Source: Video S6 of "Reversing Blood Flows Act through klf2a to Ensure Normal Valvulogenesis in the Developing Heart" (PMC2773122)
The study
The authors use high-speed imaging of living zebrafish embryos to follow blood flow in the beating heart before valves form. They alter flow with morpholinos, drugs or temperature, and examine gene expression and valve formation.

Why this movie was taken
It compares flow through the atrioventricular (AV) canal at 48 hours postfertilization in embryos injected with morpholinos (MO) against three genes chosen because they affect heart contractility. Left: cx36.7 MO; middle: ttna MO; right: myh6 MO. There is no control panel. Images are greyscale, apparently unstained transmitted light (brightfield); moving blood cells serve as flow tracers. Atrium and ventricle are labelled in the first frame. The bar below each panel is the authors' scoring of flow direction: black (+) atrium to ventricle, red (-) ventricle to atrium, white (0) no flow; a white arrowhead marks the current time. Each panel has its own millisecond clock, ending at 1623, 1691 and 641 ms (left to right), so playback rates may differ between panels. No scale bar.

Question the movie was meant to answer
What is the direction and timing of blood flow between atrium and ventricle over the heartbeat in each morphant, and how do the three compare?

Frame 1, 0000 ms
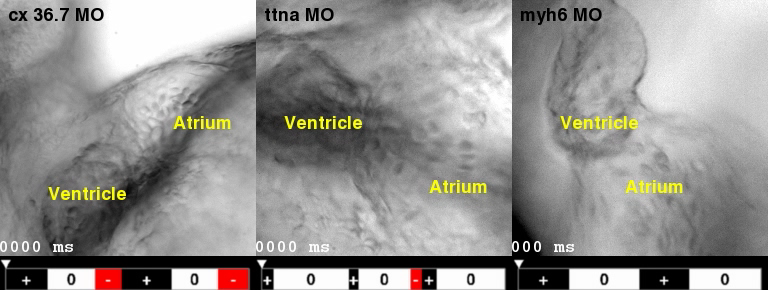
The embryonic zebrafish heart at 48 hours is two chambers in series: the atrium receives venous blood and contracts first, driving it through the narrow AV canal into the ventricle, which then ejects it. There are no valve leaflets yet, so direction depends on how strongly and in what order the atrial, canal and ventricular myocardium squeeze. From other work, endocardial cells lining the canal sense this flow, including its reversals, and flow-responsive genes such as klf2a help build the valve.

Each knockdown weakens the pump differently. Titin (ttna) is the sarcomere's elastic scaffold, myh6 encodes the atrial myosin motor, and cx36.7 is a connexin needed for normal early myocardial sarcomere organization.

All three hearts begin in a phase the authors score as forward filling, though one still cannot show motion. In the cx36.7 morphant, blood cells crowd the atrium near the canal. In the ttna morphant, individual cells are resolved at the atrial side of the canal, so they are probably moving slowly. The myh6 morphant has cells scattered through a broad atrium beneath a sharply outlined ventricle. The bars predict recurring reversal with cx36.7 loss, irregular flow with one brief reversal with ttna loss, and none with myh6 loss.

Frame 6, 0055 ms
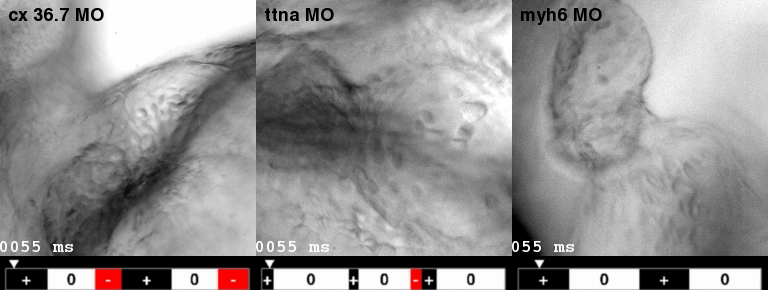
The myh6 morphant's ventricle is filling, probably by drawing blood in as it relaxes. Its wall bulges outward and toward the atrium as atrial blood cells move to the canal, and the leading cell reaches the opening by about 45 ms and is no longer visible there at 55 ms, presumably having entered. With atrial myosin depleted, the atrium shows no obvious squeeze, so ventricular recoil is a likely driver, although venous pressure could also push blood in.

The other two pumps move less blood. In the cx36.7 morphant, the packed atrial cells drift together toward the canal, by roughly a third of a cell width, which supports its forward score although none is followed through. In the ttna morphant, atrial cells shift and come into sharper outline without a clear crossing. Its domed ventricular wall begins to rise outward from about 45 ms, so this ventricle too may be starting to relax, more than halfway through its short forward phase. The clocks run in step, so these differences reflect real timing. Resolved cells alone are weak evidence for slow flow in the ttna heart, since the myh6 cells stay distinct while advancing.

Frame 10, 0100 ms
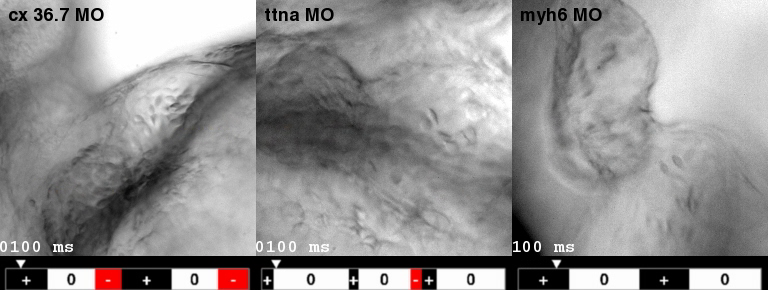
The myh6 morphant's ventricle is still filling, but the inflow is losing force. Its lower wall balloons further toward the atrium, and from about 68 ms elongated blood cells appear in its lumen and move deeper, away from the canal. That strengthens the earlier inference that cells were entering. A pair of atrial cells keeps advancing toward the canal, but more slowly after about 77 ms, as expected if the pressure gradient is running down as the ventricle fills. The atrial wall still shows no obvious squeeze, so relaxation suction or venous pressure remains the likely driver.

The ttna morphant's ventricle is relaxing: its domed wall rises outward through this interval, overlapping the last of the scored forward flow, which ends near 87 ms. Atrial cells shift toward the canal until about 77 ms and then stop, so any blood drawn in came in one brief pulse.

In the cx36.7 morphant, the atrial cells stream together toward the canal and are speeding up, now covering about one cell width every 70 to 80 ms. This directly supports its scored forward flow.

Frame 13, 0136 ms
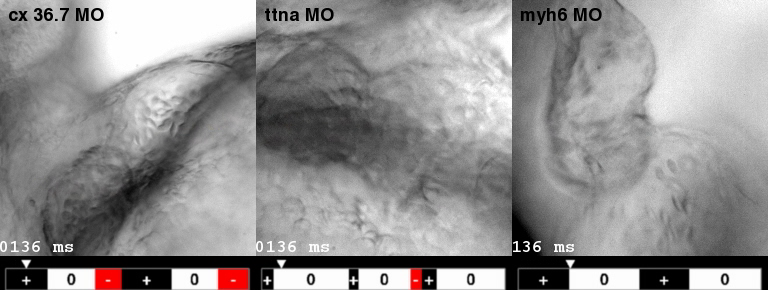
The ttna morphant's atrium is contracting although no blood is scored as crossing the canal. Its lower wall pulls inward, fastest between about 100 and 136 ms, while the tissue just beyond it hardly moves. The canal and the dense part of the ventricle are drawn toward the atrium at the same time, as expected when atrial muscle shortens and pulls the junction. An atrial blood cell slides away from the canal and is lost from focus by 136 ms. It travels in the same direction as the junction, so its movement alone does not show blood being driven back toward the veins. Rotation of the heart through the focal plane could add to this motion.

The myh6 morphant reaches the end of its forward phase, with its lower ventricular wall still creeping outward. The atrial roof sinks slightly and deeper atrial cells start moving toward the ventricle, so a brief, weak atrial squeeze may add to filling, although passive emptying would look alike. The pair nearest the canal barely moves.

In the cx36.7 morphant, atrial cells now run toward the canal at their fastest so far, about two cell widths per 100 ms.

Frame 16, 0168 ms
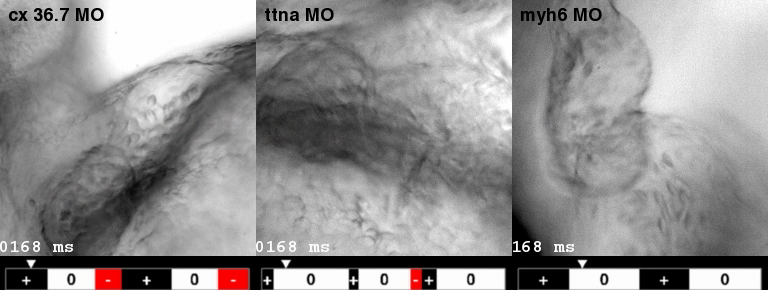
The myh6 morphant enters its scored pause, yet its atrial blood is not quite still. The lower atrial cells move up beside the distended ventricle and the leading pair creeps closer, mostly before 159 ms, but no cell is seen entering. At this scale viscosity stops coasting blood almost at once, so something must still be pushing, probably venous inflow or a very weak atrial squeeze, with too little pressure to drive flow through the canal. Features inside the lower ventricle also rearrange while its outline barely changes, so ejection is not clearly under way.

In the ttna morphant, the inward pull of the lower wall fades by about 160 ms, the canal stops moving toward the atrium, and the atrial cells become hard to resolve. This fits the end of an atrial contraction without canal flow, although tilt through focus remains possible.

In the cx36.7 morphant, packed cells separate into distinct rounded cells by 159 ms as those nearest the canal keep moving toward it. The canal itself starts to shift toward the atrium, probably because the contracting atrium shortens, while the score remains forward.

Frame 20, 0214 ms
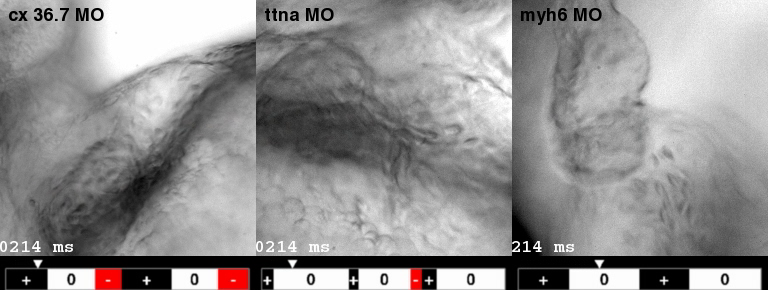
The myh6 morphant's ventricle is now ejecting, which the last note could not yet confirm. Its lower wall retracts from the atrium at a steady rate, while cells in the upper lumen stream away from the canal, presumably toward the outflow tract. The waiting atrial pair stays almost in place. The ventricle therefore contracts without visible backflow, probably because the canal myocardium pinches shut while the outflow offers the easier path. Atrial myosin loss has evidently spared enough ventricular contraction for this.

In the ttna morphant, the canal swings back toward the ventricle from about 190 ms, and elongated folds sharpen there by 214 ms. They look like gathered lining rather than blood, so the canal is probably narrowing, although refocusing could also reveal them. No cell clearly crosses.

In the cx36.7 morphant, the canal and the near end of the ventricle are drawn quickly toward the atrium, carrying the neighbouring cells with them, and rounded cells give way to streaks. A shortening atrium would do this while still emptying forward, as scored, but the shift hides how fast blood passes through.

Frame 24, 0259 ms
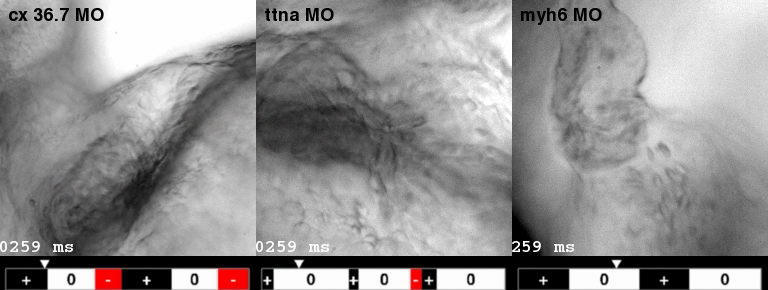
The myh6 morphant's ventricle keeps contracting, mainly in the part facing the atrium. Its lower wall retracts further and the end tapers as darker folds gather inside, while the upper outline hardly changes, so blood is probably being shifted from that end toward the outflow. The atrial pair still waits beside the canal, strengthening the case for a closed or pinched passage. Atrial cells lie below the retreating wall, perhaps because the atrium is refilling the vacated space.

In the ttna morphant, the canal keeps moving back toward the ventricle and its folds draw together, so the ventricle is probably contracting and pulling the junction with it. Atrial blood follows in the same direction, but none is seen to cross, matching the scored pause. Whole-heart rotation could look similar.

The cx36.7 morphant nears the end of its scored forward phase. Its canal finishes a shift toward the atrium of more than one cell width by about 240 ms, and the cells beside it then move toward the ventricle again. The likely sequence is atrial contraction ending, with the last forward flow passing as it does.

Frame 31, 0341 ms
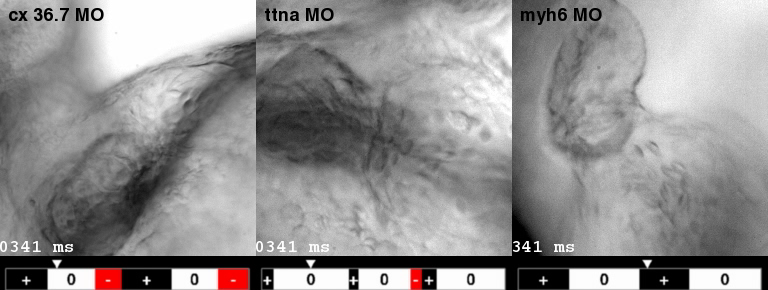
The myh6 morphant is moving from ejection into its next filling phase. The end of the ventricle facing the atrium stops retracting by about 290 ms, holds, and starts to move outward again between about 318 and 341 ms. A thickened rim surrounds a clearer lumen there, as expected when shortened myocardium reaches the end of its squeeze. The waiting atrial pair creeps toward the canal from about 295 ms, then jumps forward by 341 ms, matching the scored return of forward flow. Neither cell has visibly entered. The jump coincides with the wall's first outward movement, which fits relaxation lowering the pressure, but venous pressure could contribute.

In the ttna morphant, the domed ventricular wall sinks slowly and the folds stay gathered at the canal, so the ventricle is probably still contracting, gently. Rounded atrial cells drift toward the ventricle and slow after about 318 ms, without a visible crossing.

The cx36.7 morphant enters its scored pause. Its canal slides back toward the ventricle and fine outlines emerge. Atrial cells drift the same way, some of them carried with it, so little need be crossing.

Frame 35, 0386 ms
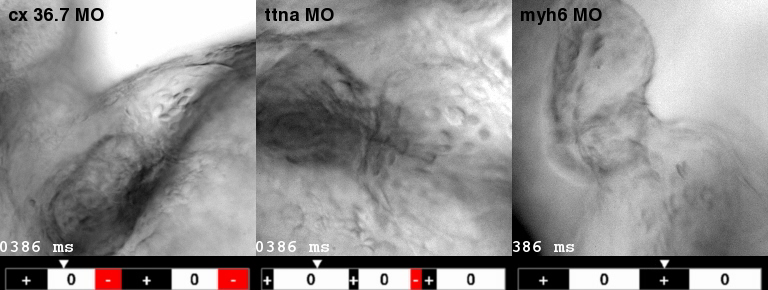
The myh6 morphant's ventricle is relaxing and refilling, and atrial blood now follows it. The end facing the atrium re-expands toward it and the waist beside the canal moves outward, fastest between about 350 and 364 ms. The waiting pair reaches the canal and is gone by 364 ms, presumably inside, while a second pair moves up behind it. The atrial wall shows no matching squeeze, and inflow quickens as the ventricle widens. Both points strengthen the case for relaxation suction, aided perhaps by venous pressure. Rounded cells also appear in the upper lumen from 350 ms. They are too far from the canal to be that pair, so residual blood or slight return from the valveless outflow is possible.

In the ttna morphant, the folds at the canal and the cells beside it barely shift, fitting its continued scored pause.

In the cx36.7 morphant, distinct oval cells emerge near the canal and drift toward it, about one cell width per 80 ms, while the canal slides slowly toward the ventricle. Some blood may still be approaching the mouth, but no cell crosses and the authors score no flow.

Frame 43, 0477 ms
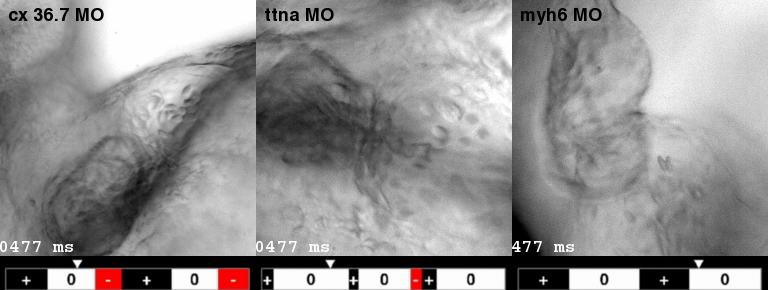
The myh6 morphant's ventricle completes its relaxation, and inflow ends as it fills. Its end facing the atrium advances until about 465 ms, while its flank broadens abruptly between about 431 and 454 ms, just as the authors' score changes to no flow. The atrial roof sinks slightly and deeper atrial cells surge toward the distended wall at the same time, as they did near 136 ms. A late, weak atrial squeeze is possible, although passive emptying would look similar. The next pair of atrial cells creeps closer but does not enter. The repeat gives a cycle of about 316 ms, close to 190 beats per minute.

In the ttna morphant, rounded atrial cells drift only slightly toward the canal while folds stay gathered there and the ventricular dome sinks slowly. The ventricle is probably still contracting, but with too little force to move much blood.

In the cx36.7 morphant, more oval cells become distinct near the canal and creep toward it together, steadily slowing. The canal slides the same way, so part of this is tissue movement, consistent with a pause in which little blood crosses.

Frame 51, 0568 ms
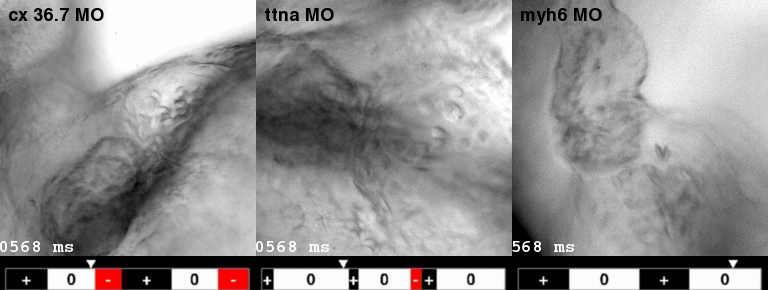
The myh6 morphant's ventricle is ejecting again, which confirms a regular rhythm. Its end facing the atrium draws steadily back, with folds thickening inside, while its upper outline barely changes. Small rounded cells gather in the mid and upper lumen by 555 ms, probably blood displaced toward the outflow. The waiting atrial pair hardly moves, as in the first ejection: a second squeeze without visible backflow argues that the canal resists reversal even without leaflets. Atrial cells spread beneath the retreating wall, probably as the atrium refills the vacated space.

The ttna morphant stays nearly idle until about 555 ms. Then the tissue at the canal and the neighbouring atrial cells shift and change focus together, possibly the start of a weak beat just before its next scored forward phase.

In the cx36.7 morphant, oval cells bunch on the atrial side and their creep toward the canal dies away, reaching a standstill by about 567 ms. The canal is still being drawn slowly toward the ventricle, so the ventricle may be contracting and raising pressure against the incoming blood before the scored reversal.

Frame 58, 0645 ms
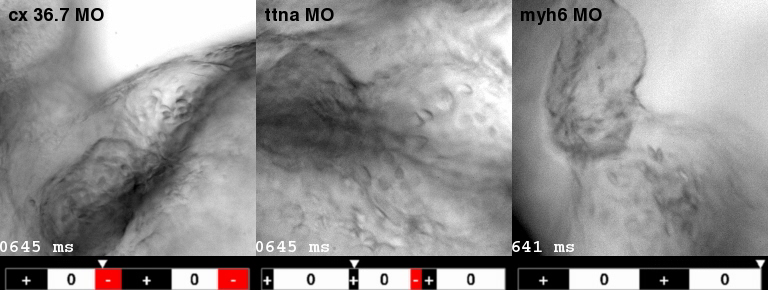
The ttna morphant is delivering the weak beat suspected in the last note. Atrial blood cells advance toward the canal from about 591 ms, shortly before the authors' brief forward phase begins near 612 ms, and the leading cell fades from view there between 623 and 636 ms. It may have entered, but the canal's striped texture changes at the same moment, so refocusing could also hide it. From about 600 ms the domed ventricular wall springs outward, as it did during the first forward pulse, so a relaxing ventricle is probably drawing the blood. Rounded cells appear along the lower atrial wall as the space there opens, which also argues against a uniform atrial squeeze.

The myh6 morphant's ventricle has finished its second ejection: its tapered end stops retracting by about 601 ms, as it did near 290 ms, which supports the 316 ms cycle. The atrial pair creeps only slightly toward the canal. This clip ends without visible reversal.

The cx36.7 morphant enters its scored reversal, and blood can be seen turning round. From about 601 to 612 ms the clustered atrial cells, until now creeping toward the canal, begin moving away from it. Ventricular contraction against an open canal would do this, though no cell is followed backward through it.

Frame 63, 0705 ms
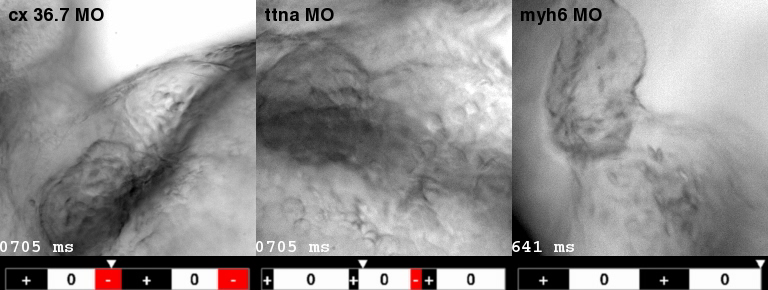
The ttna morphant's atrium contracts again, but too late to push blood through the canal. Its lower wall pulls steadily inward, somewhat faster after about 668 ms as the scored forward phase ends, while the tissue beyond stays nearly still. The canal and ventricle are drawn toward the atrium with it, as in the previous beat. A rounded cell at the canal mouth, visible again by about 658 ms, and another farther into the atrium both slide away from the canal, so they are probably carried by the junction rather than pumped backward. The cycle is about 556 ms, compared with 316 ms for the myh6 heart. Because the ventricle widened during the forward pulse and the atrium contracts mostly after it, ventricular relaxation is the better candidate for driving that pulse, although rotation through focus could exaggerate the wall movement.

In the cx36.7 morphant, oval cells on the atrial side keep moving away from the canal, about one cell width per 100 ms, and smear into streaks by 691-705 ms. This is the reversal the authors score, now visible in the blood itself.

The myh6 clip has ended and adds nothing new.

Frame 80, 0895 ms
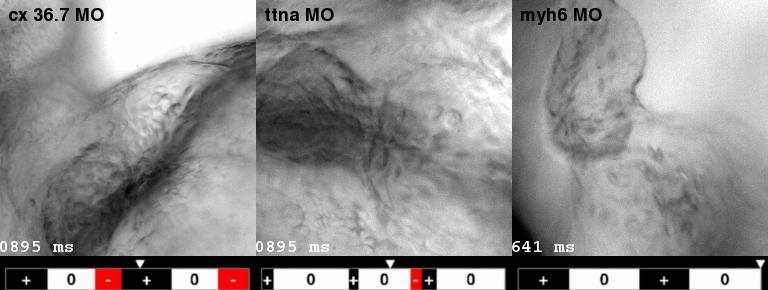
The ttna morphant's canal appears to draw closed while blood stays on the atrial side of it. The folds at the canal turn back toward the ventricle from about 740 ms, fastest until about 800 ms, and then converge into a tight radiating cluster by 864-895 ms, as expected if canal muscle is pinching the endocardial lining. Elongated folds at its mouth reappear in almost the same form as one beat earlier, so they are lining rather than blood. A ring-shaped cell drifts slowly across the atrium from 827 ms, slowing by 895 ms, so blood is displaced locally, as scored. Tilt through focus could mimic some of the gathering, but the repeat about 556 ms after the first supports a regular beat.

The cx36.7 morphant passes from reversal to forward flow. Its atrial cells stop retreating by about 750 ms, pause, and from about 775 ms head back toward the canal, gathering speed to more than one cell width per 100 ms by 885 ms. The authors mark the change near 780 ms. The heart repeats about every 825 ms, the slowest of the three, though no cell is followed through the canal.

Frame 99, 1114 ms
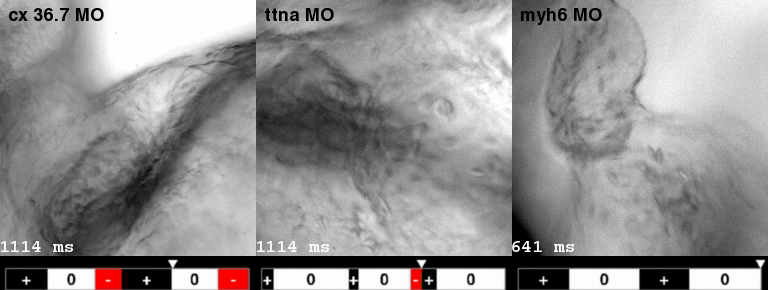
The authors score the ttna morphant's only reversal here, between about 1037 and 1112 ms, but the blood gives little independent sign of it. Until about 1000 ms the folds at the canal stay gathered and atrial blood cells stand in file at its mouth. From about 1045 ms the folds loosen and blur, and the dense ventricular mass narrows by 1114 ms, yet the same change ended the previous pause, near 500-568 ms, without a scored reversal. The atrial cells nearest the canal are almost stationary throughout. Any backward leak is therefore small. A ventricle still contracting as the canal loosens could cause it, but this is a guess.

In the cx36.7 morphant, forward flow is at its strongest. Cells beside the canal run toward it at about two cell widths per 100 ms near 930 ms, then stretch into streaks and vanish as their pocket narrows. From about 960 to 1080 ms the canal is drawn toward the atrium, probably by the shortening atrium, just as in the first forward phase about 825 ms earlier. Emptying of the atrium into the ventricle is now well supported.

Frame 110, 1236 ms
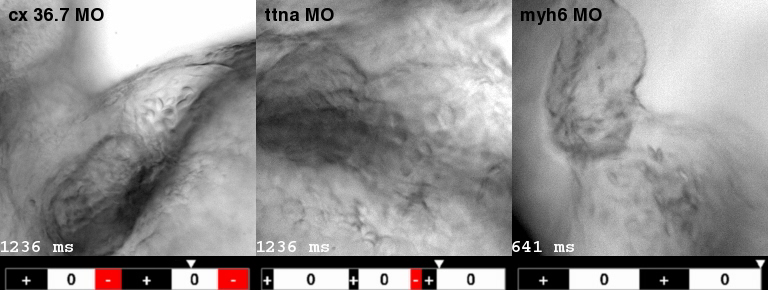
The ttna morphant follows its brief scored reversal with another feeble beat. As the forward phase begins, the lower atrial space opens and rounded blood cells become distinct along its wall, until about 1182 ms. The domed ventricular wall moves outward over the same period. A glinting, edge-on cell farther into the atrium moves across the lumen, then turns slightly toward the canal. No cell is seen entering, so the forward transfer is probably tiny. From about 1191 ms the lower wall pulls inward quickly while the tissue beyond stays nearly still, again late in the forward phase. That fits a pulse drawn by ventricular relaxation better than one pushed by the atrium, although rotation remains possible. Similar inward pulls near 123 and 668 ms support a cycle of about 556 ms.

The cx36.7 morphant is pausing: oval cells reappear beside the canal from about 1159 ms and creep toward it without crossing, while the canal slides back toward the ventricle. A similar pause began near 280 ms, about 825 ms earlier.

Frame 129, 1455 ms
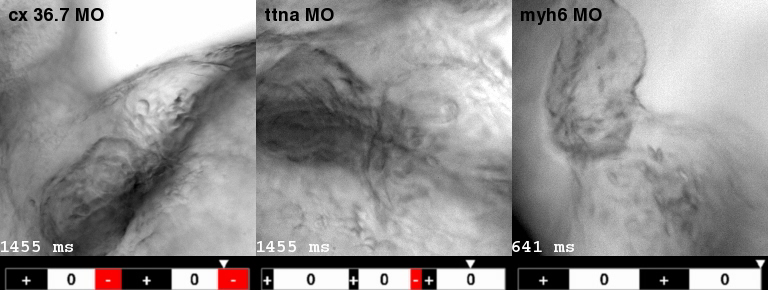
The ttna morphant's canal draws together again after its weak beat, without moving blood through. The canal is first pulled toward the atrium until about 1270 ms as the lower atrial wall moves in. It then turns and sweeps toward the ventricle, fastest at about 1300-1341 ms, and its folds gather by 1386 ms and creep only slightly further. This order suggests an atrial contraction followed by a ventricular one, each pulling the junction toward itself. The earlier inward pull cannot easily be ventricular, because the canal was then moving away from the ventricle. Elongated cells line up outside the folds, while a ring-shaped cell turns and drifts slowly within the atrium. A similar gathering about 556 ms earlier supports canal pinching in each cycle, although rotation could contribute.

The cx36.7 morphant ends its pause as its oval cells slow to a halt beside the canal. From about 1410-1430 ms they turn and start moving away from it, matching the reversal scored from about 1420 ms. The previous turn came about 820 ms earlier, supporting a reversal in each beat.

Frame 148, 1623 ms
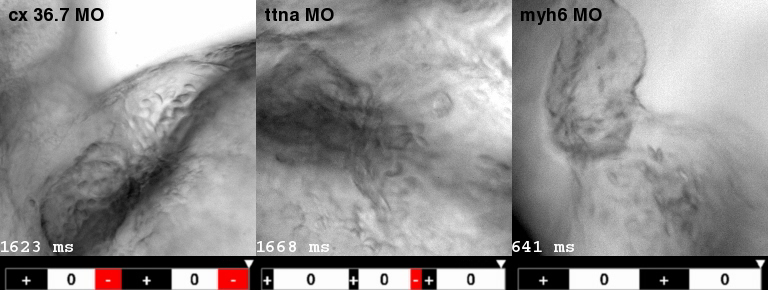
The cx36.7 morphant shows clear backflow for the second time, probably because its ventricle contracts before the valveless canal can close. Its atrial cells move away from the canal at about one cell width per 100 ms, stretch by 1523 ms into streaks fanning into the atrium, and stop near 1566 ms, regaining their outlines. By about 1611 ms they edge toward the canal again, just before the clip ends. The same sequence ran about 820 ms earlier, so reversal recurs with the beat, although no single cell is followed through the canal. In control hearts of the same study, blood also reverses at this age, so backflow alone is not a defect of this morphant.

The ttna morphant stays still until about 1568 ms, folds gathered and ring-shaped cell almost stationary. Its dense ventricular mass then blurs and narrows by 1668 ms, as it did near 558 and 1114 ms. Only the middle of these three beats is scored with a reversal, so this narrowing is not evidence of backflow by itself.

Across the clips, the scoring shows repeated reversal with cx36.7 loss, mostly stalled flow with ttna loss, and only forward flow with pauses in the myh6 morphant.

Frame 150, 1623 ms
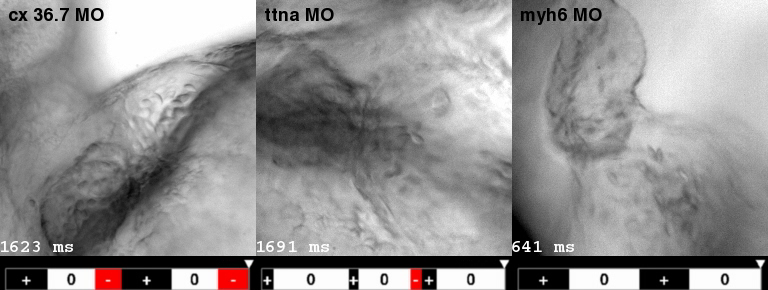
The ttna morphant, the only clip still running, ends with its blood barely stirring and no transfer through the canal. Over these last 23 ms the glinting, edge-on cell at the canal mouth and the curved cell below it creep toward the ventricle, while the ring-shaped cell hardly moves. Rounded and elongated cells become more distinct along the lower atrial wall, whose folds shift slightly. The lower space opened in a similar way just before or during the two earlier forward pulses, about 550 ms apart, so this is probably the start of another ventricular relaxation. If so, it has not yet produced enough suction to draw blood across, and the authors still score no flow. Slight rotation or refocusing could explain changes this small.

The cx36.7 and myh6 clips have ended and add nothing. Whether the next ttna beat would have moved blood forward cannot be told from this movie.

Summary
A 48-hour heart without valve leaflets relies on timed contraction and relaxation of atrium, canal and ventricle to keep blood moving forward.

With atrial myosin reduced, the myh6 morphant's ventricle still works regularly, every 316 ms or so. Its end facing the atrium expands at about 40-150 and 340-465 ms, as atrial cells disappear into the canal, and retracts at about 165-290 and 480-600 ms without visible backflow. The atrial roof moves only slightly, late in filling, so ventricular recoil or venous pressure probably does most of the filling.

The ttna morphant beats regularly, about every 556 ms, but moves little blood. In each beat the ventricular dome springs outward during or near the brief forward pulse, the atrial wall then pulls in and draws the canal toward the atrium, and finally the folds of the canal return toward the ventricle and gather.

The cx36.7 morphant is slowest, about 825 ms. Its atrial cells run toward the canal (0-180, 780-990 ms), creep during pauses, and move away from it at about 610-740 and 1420-1560 ms.

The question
The movie answers this well for timing, partly for cause. From the bars, the cx36.7 heart runs forward (0-281, 781-1109 ms), pauses, then reverses (601-781, 1419-1623 ms), with reversal filling about 24% of the clip. The ttna heart is stalled for about 80%, with three short forward pulses and one reversal, about 5%. The myh6 heart alternates forward flow and pauses, with no reversal.

The blood cells independently support the myh6 inflow and both directions in the cx36.7 heart, although no cell is followed through the canal itself. The single ttna reversal (about 1037-1112 ms) has no clear counterpart in cell movement.

The study's control movies change the reading. Control hearts of this age also reverse, by about 37% of one clip at 48-55 hours. In hearts paced by temperature the labels give 8% at 3.0 Hz, 22% at 2.4 Hz, 35% at 1.5 Hz and 24% at 1.2 Hz. The cx36.7 heart, at 1.2 Hz and 24%, therefore resembles a slow control heart. The ttna heart (1.8 Hz) reverses far less than controls of nearby rate, and the myh6 heart (3.2 Hz) somewhat less than the 3.0 Hz control. One short clip per morphant limits generalization.

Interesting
1. Ventricular relaxation may pull blood forward. In the myh6 heart, the waiting cells jump toward the canal as the wall first moves outward (329-341 ms). In the ttna heart, the dome rises around each forward pulse and the atrium contracts mostly later. Confidence is moderate for both. Test by tracking labelled blood cells and both chamber volumes in fast light-sheet movies, while optogenetically silencing either chamber.

2. Canal muscle may resist backflow without leaflets. The myh6 atrial cells wait beside the canal through two ejections, while nearly identical folds gather in the ttna canal every beat. Confidence is moderate for myh6; in ttna, ventricular pull or rotation could explain the folds. Test by imaging labelled endocardium and canal myocardium, measuring lumen width against flow.

3. Heart rate alone may explain the cx36.7 reversal, because a control at the same rate reverses as much, whereas weak pumping probably removes reversal in the ttna heart. Reduced reversal could matter for valves: other work links oscillating flow to klf2a in the canal and finds klf2a lowered in myh6 morphants [PMC4894956]. Confidence is moderate for the rate match and low for cause. Test by pacing all hearts at equal rates at one temperature, with mutants and more embryos.

